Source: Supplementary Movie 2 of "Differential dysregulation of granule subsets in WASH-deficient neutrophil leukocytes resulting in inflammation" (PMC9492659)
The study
The authors ask how WASH, a protein that promotes branched actin assembly through the Arp2/3 complex, affects the movement and release of different kinds of secretory granules in neutrophils. They compare wild-type mouse neutrophils with neutrophils from Wash-cKO mice, which lack WASH in blood-forming cells.

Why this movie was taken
It shows a live Wash-cKO neutrophil from mouse bone marrow; Supplementary Movie 1 is the wild-type counterpart. The cell was transfected with EGFP-LAMP3 (green; LAMP3 is also called CD63), a membrane protein used here to mark azurophilic granules. Imaging is by TIRF microscopy, which lights up only about the 100 nm nearest the coverslip, so green signal comes from at or close to the plasma membrane. Single panel, one channel. About one frame per second; the printed clock runs from 00:00 to 02:27 (read as min:s). Scale bar 5 µm. Whether the cell was stimulated is not stated for this movie.

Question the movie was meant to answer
How do LAMP3-marked granules close to the plasma membrane behave over time in a neutrophil lacking WASH?

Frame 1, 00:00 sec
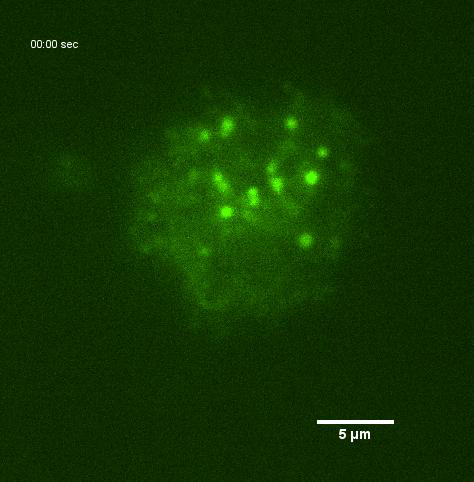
This neutrophil carries azurophilic granules, lysosome-like stores of myeloperoxidase and serine proteases that mostly feed phagosomes and are normally released to the outside only sparingly. To be secreted, a granule must reach the cell cortex, pass or be held by its actin meshwork, be tethered and primed by Rab27a and its effectors, and fuse through SNAREs. WASH, known in other cells for activating Arp2/3 on endosomes, could build branched actin around vesicles that either moves them or restrains them. This cell lacks WASH, so the movie asks whether its granules stay put, wander, come and go from the membrane, or fuse.

At the start, the cell is spread on the coverslip with a footprint about 15 µm across, and roughly a dozen distinct EGFP-LAMP3 granules already lie within TIRF reach of the plasma membrane. They sit mainly in the central and upper footprint, several in close pairs that may be neighbouring or tethered granules. Dimmer spots are probably granules slightly deeper, or carrying less LAMP3. The faint haze between them could be LAMP3 in the plasma membrane or out-of-focus granules. Presence here does not show docking: a single frame cannot tell held granules from passing ones, nor establish an effect of losing WASH.

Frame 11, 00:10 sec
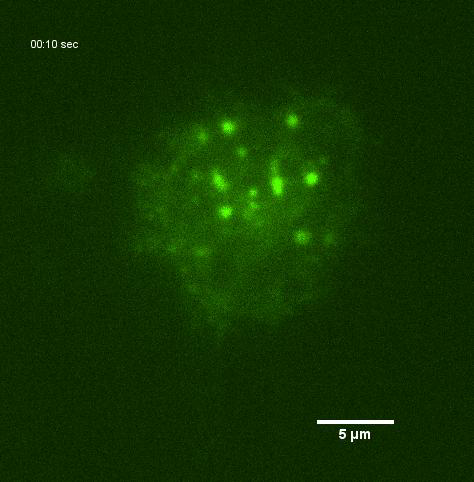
The granules near the membrane split into two behaviours: most are held in place sideways, while a few move mainly in depth. The brightest granule, on the right side of the cell, shifts by less than 0.1 µm in 10 s, and the upper-left, left-central and lower central ones are about as fixed. This suggests confinement by tethers or the cortical actin mesh, so losing WASH has not set all granules free to roam. The lower-right granule is looser: it creeps about 0.4 µm in the same time.

The upper-right granule dims within about 3 s, then recovers by 7 s at nearly the same spot, probably by withdrawing and returning. Because TIRF excitation falls off steeply, moves of tens of nanometres would suffice. Its neighbour nearer the cell edge, just beside the brightest granule, fades by 4 s without recovering, while a dim granule becomes visible in the upper centre at 7 s, probably arriving from deeper. In the right-central pair the upper granule dims in place between 4 and 8 s, probably by retreating, while the lower one lengthens, as two closely packed granules would.

No granule shows a flash with LAMP3 spreading outward, so the fading looks more like retreat than exocytosis, although brief events could be missed at this frame rate.

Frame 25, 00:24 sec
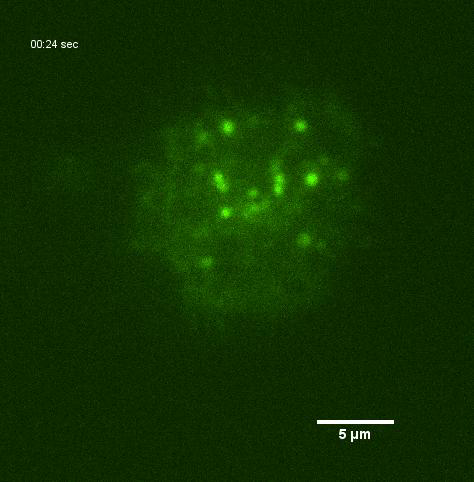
Granules that had retreated come back to the places they left, while a stably held set stays put. The brightest granule and the upper-left one again stay within about 0.15 µm, now for 24 s in all, which strengthens the case for tethers or cortical confinement. The upper-right and lower-left granules instead each shift roughly 0.6–0.7 µm over 14 s. That is slow for sustained motor transport, so probably loose confinement or a shifting cortex.

The upper right-central granule is back at 12 s where it had dimmed, is strongest at 15–18 s, flickers and is dimmer again at 24 s. The site beside the brightest granule also fills again from about 13 s, within about 0.3 µm of where the earlier granule faded, and dims at 24 s. Each could be the same granule bobbing in depth or a new one taking its place. A visitor beside the lower-right granule lasts only from about 10 to 14 s, and the upper-centre newcomer is lost. The lower right-central body resolves into two spots by 24 s, so its lengthening was more likely contact or overlap than fusion.

No fading granule leaves a spreading LAMP3 cloud, so retreat still fits better than exocytosis. Without the wild-type cell, none of this can be assigned to losing WASH.

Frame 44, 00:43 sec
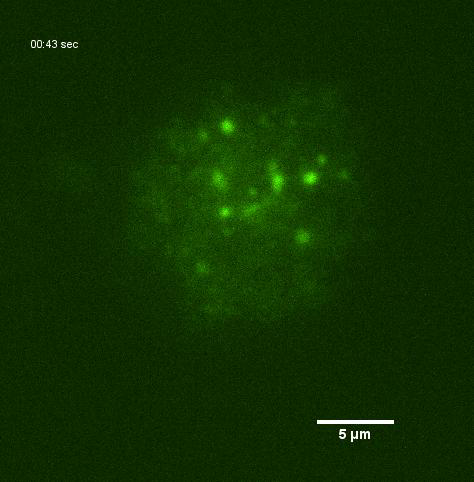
The membrane-near granule population turns over mainly by movement in depth, while the held set stays put. The upper-right granule, which had been wandering sideways, loses most of its signal by 28–29 s. A granule then brightens for about 2 s at 33 s, some 0.7 µm nearer the cell edge, and is gone by 37 s; it may be the same granule making a last approach. Core and surroundings dim together and no LAMP3 cloud is left, so withdrawal remains likelier than exocytosis, though a fusion lasting under a second could be missed.

Meanwhile the granule beside the brightest one, dim but steadily present from about 25 s, strengthens at 34–42 s and dims at 43 s. It stays within about 0.4 µm, as if retained, perhaps by tethers or the cortex. The upper right-central granule brightens again at 27–28 s and at 33–37 s. The whole right-central cluster then dims at 39–40 s and partly recovers, without the held granules around it fading as much, which suggests local axial motion, possibly cortical undulation, rather than a focus change.

The brightest and upper-left granules still barely shift, now for 43 s, and so does a lower central one, below the left-central pair. Without WASH, this cell can therefore still bring granules to the membrane and hold them there.

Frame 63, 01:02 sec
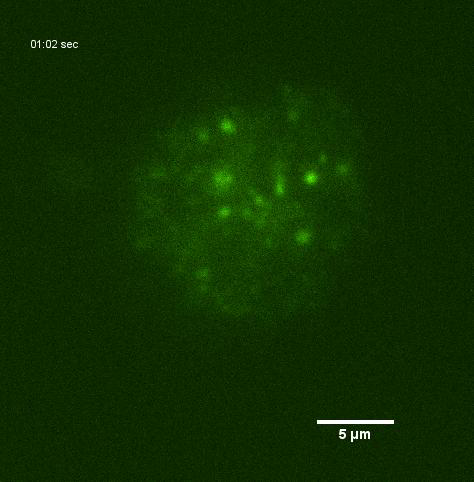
The held granules keep their places while smaller sets around them regroup, so stable holding and local exchange go on side by side in this WASH-deficient cell. The brightest, upper-left and lower central granules still lie within about 0.1 µm of where they started a minute ago, as expected for tethering or a stiff cortical mesh. The lower-right granule shifted about 0.3–0.4 µm earlier but now moves less than 0.1 µm, so it too seems held, more loosely.

Around them, a dim granule appears about 1.3 µm from the left-central one at 56 s and closes in over the next few seconds, until the two form one broad, dimmer patch. Overlap or contact is likeliest; LAMP3 spreading after fusion with the plasma membrane would also broaden it, so only its persistence can decide. A visitor beside the lower-right granule shows faintly from about 49 s, is strongest at 59 s and is gone by 62 s. The brightest granule's companion dims in place, probably through a small retreat.

The dim central granules repeatedly gather and separate without net travel, and the right-central cluster dims and shifts about 0.4 µm. This looks more like local jostling than directed transport.

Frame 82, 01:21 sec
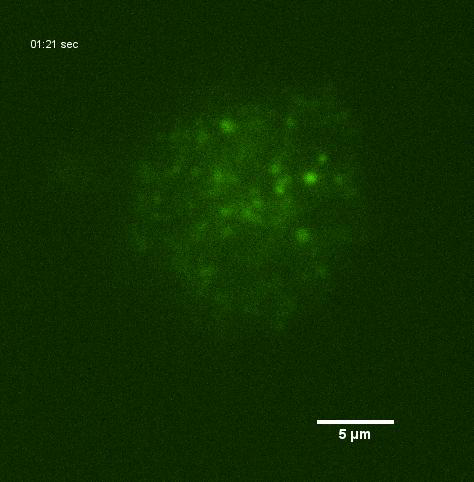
The left-central pair settles the question left open last time: the broad patch resolves into two granules at 65 s and again at 74–80 s. LAMP3 spilling into the plasma membrane would not re-form as spots, so the granules were overlapping or touching, and neither had fused. By 81 s the newcomer has faded, while the resident granule flickers dimmer but remains at its place. The long-held lower central granule beneath them loses nearly half its signal between 74 and 80 s without moving and without a spreading cloud. That is faster than the cell's gradual bleaching, so it is probably retreating slightly from the membrane.

The right-central granules separate to about 1.3 µm and take turns: the lower dominates at 72 s, the upper at 75 s, both at 78 s. Such independent changes favour each granule moving in depth, rather than one shared cortical undulation. A granule near the upper-right edge reappears at about 71 s and is dim again by 81 s.

The brightest and upper-left granules remain within about 0.1 µm of where they began, now for 81 s, and the lower-right one hardly shifts in this interval. The brightest one's companion has brightened at the same spot, so it too is being retained.

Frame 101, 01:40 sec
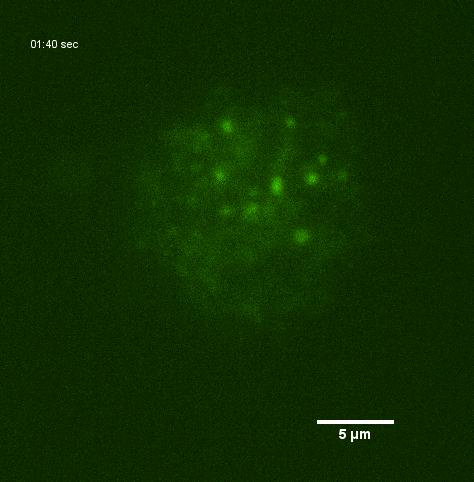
The granules now move mostly in depth, at sites they keep. The left-central granule brightens and becomes more compact by 100 s, almost where it was. The upper-right granule is bright at 84 s, dim at 87–91 s and brighter again by 94 s, shifting less than 0.2 µm. A vesicle that had emptied its LAMP3 into the plasma membrane would not reappear this way, so these granules are probably bobbing while loosely tethered. A broad, hazy patch below the upper-left granule swells at 86–88 s and again near 95 s, fading within seconds each time. No bright granule collapses there first, so it is more likely a deeper LAMP3 compartment nearing the membrane than LAMP3 released into it.

The right-central granules line up and brighten at 88–94 s, then condense into one bright, slightly elongated spot. Earlier mergers here came apart, so contact or overlap is likelier than granule–granule fusion. A right-edge visitor peaks near 87–88 s and then dims, and the lower-left granule fades after 87 s without a clear spreading cloud.

The three held granules shift by about 0.1 µm or less in this interval. The brightest dims by about a fifth, more than the cell as a whole, so a small retreat probably adds to bleaching.

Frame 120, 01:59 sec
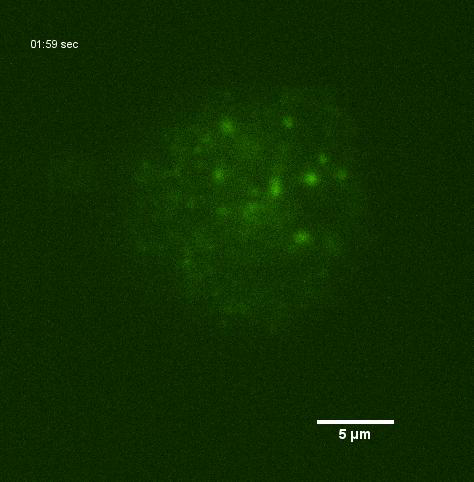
The cell holds granules at more fixed sites than the brightest, upper-left and lower-right ones. The left-central granule stays within about 0.1 µm for this whole interval, and the brightest granule's companion is still in place, more than a minute after it steadied there. Granules that settle late can therefore be retained without WASH, probably by the same tethers or cortical confinement. Holding is not permanent, though: the lower central granule, fixed for over a minute earlier on, now barely stands out from the haze.

Other granules keep sampling depth at nearly fixed positions. The upper-right one brightens, peaks near 113 s and dims by 119 s while shifting about 0.2 µm, and the right-edge visitor strengthens again at 111–119 s where it had been before. A faint LAMP3 strand now stands out between the upper-right granule and the right-central cluster, about 4 µm away. It could be a tubule, or deeper granules lined up along a microtubule; neither is labelled.

The right-central spot changes from compact to drawn-out, with a dimmer body above it at 102–106 s, then shortens again. This supports several granules in contact rather than one fused compartment. The central group blurs into a patch, but separate spots reappear at 110 s, so LAMP3 release into the plasma membrane is unlikely.

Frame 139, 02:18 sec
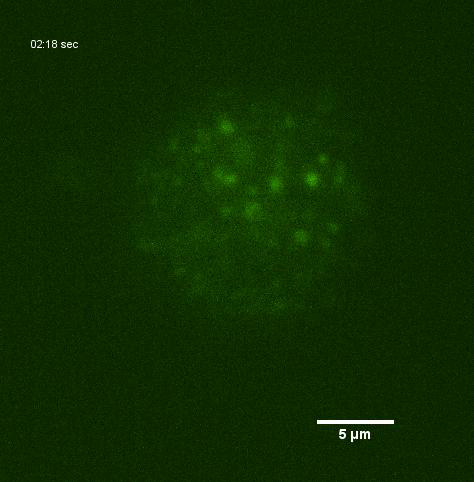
The cell is still recruiting granules to the membrane while its long-held ones stay put. A second granule appears about 0.7 µm from the retained left-central one at 134–135 s and is still there at 138 s. Since no track leads in from the side, it probably came up from deeper. It settles close to where a partner had sat at 62–65 s. The neighbour it joined dims slightly but keeps its place.

The upper-right granule fades by 128 s, partly recovers at 132 s and is faint again by 135 s, all at one spot, which adds to the case for movement in depth on a loose tether. A visitor beside the lower-right granule appears at about 120 s, at the place visited near 12 s and 59 s, and is lost by about 130 s; another granule shows about 0.7 µm away at 138 s. Repeated visits to one spot suggest a local gap in the cortex or a patch of tethers.

The right-central spot rounds up by 125 s, then dims gradually without a spreading LAMP3 cloud, so part of the cluster has probably retreated. The brightest and upper-left granules remain within about 0.2 µm of where they began, now for 138 s; the lower-right one has drifted up to about 0.4 µm in all. The brightest one's companion also stays, so long retention does not require WASH in this cell.

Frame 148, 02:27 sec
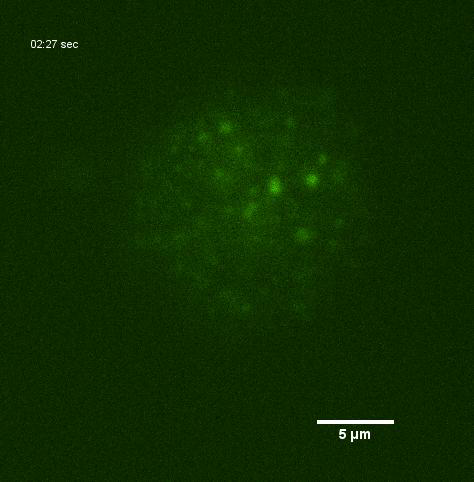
The right-central granules come back toward the plasma membrane, so the retreat I inferred last time was temporary. Their signal is weakest at about 141 s, then rises until by 147 s it rivals the brightest granule, with only about 0.1–0.2 µm of sideways shift. Both ends of LAMP3 face the cytosol, so an attached EGFP should not brighten merely because a granule loses its acidity. Approach to the membrane, or several granules overlapping, therefore fits better than fusion, and no LAMP3 spreads outward.

The left-central newcomer is lost by 142–144 s, a visit of under about 12 s, while its neighbour persists dimly. Beside the lower-right granule, a visitor peaks at 141–142 s and then fades. The upper-right granule brightens again at 144 s and dims.

The held granules and the companion remain to the end, though the lower-right one shifts about 0.2 µm. Over 147 s, this cell without WASH shows durable holding alongside repeated movement in depth and no clear exocytosis; whether wild-type cells differ needs the companion movie.

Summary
Azurophilic granules must reach the cell cortex, be held there and fuse before they can release their contents outside the cell. In this WASH-lacking neutrophil, reaching and holding are visible, but fusion is not. About a dozen granules lie near the plasma membrane at 00:00. The brightest and upper-left ones stay within about 0.2 µm to 02:27. A left-central granule also lasts throughout, and the lower-right one persists but creeps up to about 0.4 µm. A lower central granule is fixed for about 75 s, then sinks almost into the haze. The site beside the brightest granule is occupied at 00:00, empty by 4 s, filled again from 13 s and held steadily from about 25 s.

Others come and go within seconds, mostly at nearly fixed sites, which suggests small movements in depth. The upper-right granule wanders and vanishes by 37 s, and a granule flickers there from 71 s. A left-central partner touches and separates (56–81 s), and the right-central cluster repeatedly dims and recovers, last at 147 s. Tethers and cortical actin probably do the holding, but neither is labelled. Whole-cell signal falls smoothly to about 40%, as bleaching would do, and the brightest granule exceeds the display range for much of the first minute, so its early steadiness says little about depth.

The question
In this cell, LAMP3-marked granules near the plasma membrane show mixed behaviour: a few are held for the whole movie, while others visit, flicker in depth or shift locally, with little long-range travel. The persistent granules at 00:00, 01:21 and 02:27 show the holding; the upper-right site and the one beside the lower-right granule show the turnover. No fading granule leaves a clear spreading LAMP3 cloud, but one frame per second could miss brief fusion, and release from a dim granule would hardly stand out from the haze.

The movie answers the descriptive question partly: depth is inferred from brightness, identities are uncertain after gaps, and stimulation is unstated. The wild-type companion movie also contains both held and transient granules, so this mixture alone is not a sign of missing WASH. One cell of each kind cannot show whether the balance differs; that needs counts over many cells.

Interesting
1. Some membrane sites seem to be reused. A spot beside the lower-right granule is visited near 12, 59, 123 and 141 s within about 0.5 µm, and the upper-right site is filled again after its granule had wandered off. This could mean lasting tether patches or gaps in cortical actin; in natural killer cells, lytic granules are released in sparse regions of the actin mesh (PMC5835143). Confidence is low to moderate. Photoconvertible LAMP3 would show whether the same granule returns; labelled Rab27a effectors and actin could mark the sites.

2. Bright granules avoid the lower footprint throughout, although the faint haze there suggests membrane contact. The cell may be polarised, with a granule-poor, actin-rich region, or the nucleus may leave little room. I am fairly confident of the unevenness, not its cause. Imaging F-actin, microtubules and the nucleus in three dimensions would test it.

3. A lower-left spot moves about 1.1 µm toward the cell edge in the first 45 s, roughly 0.025 µm/s, then nearly stops and fades by about 01:32. If it is one granule, the creep could reflect cortical flow. Confidence is low; tracking it with actin speckles, with and without myosin II inhibition, would help.

4. A faint LAMP3 strand links the upper-right site to the right-central cluster, clearest after about 01:30. It may be a tubule or a file of deeper granules on a microtubule. Confidence in its identity is low; a microtubule label would test it.

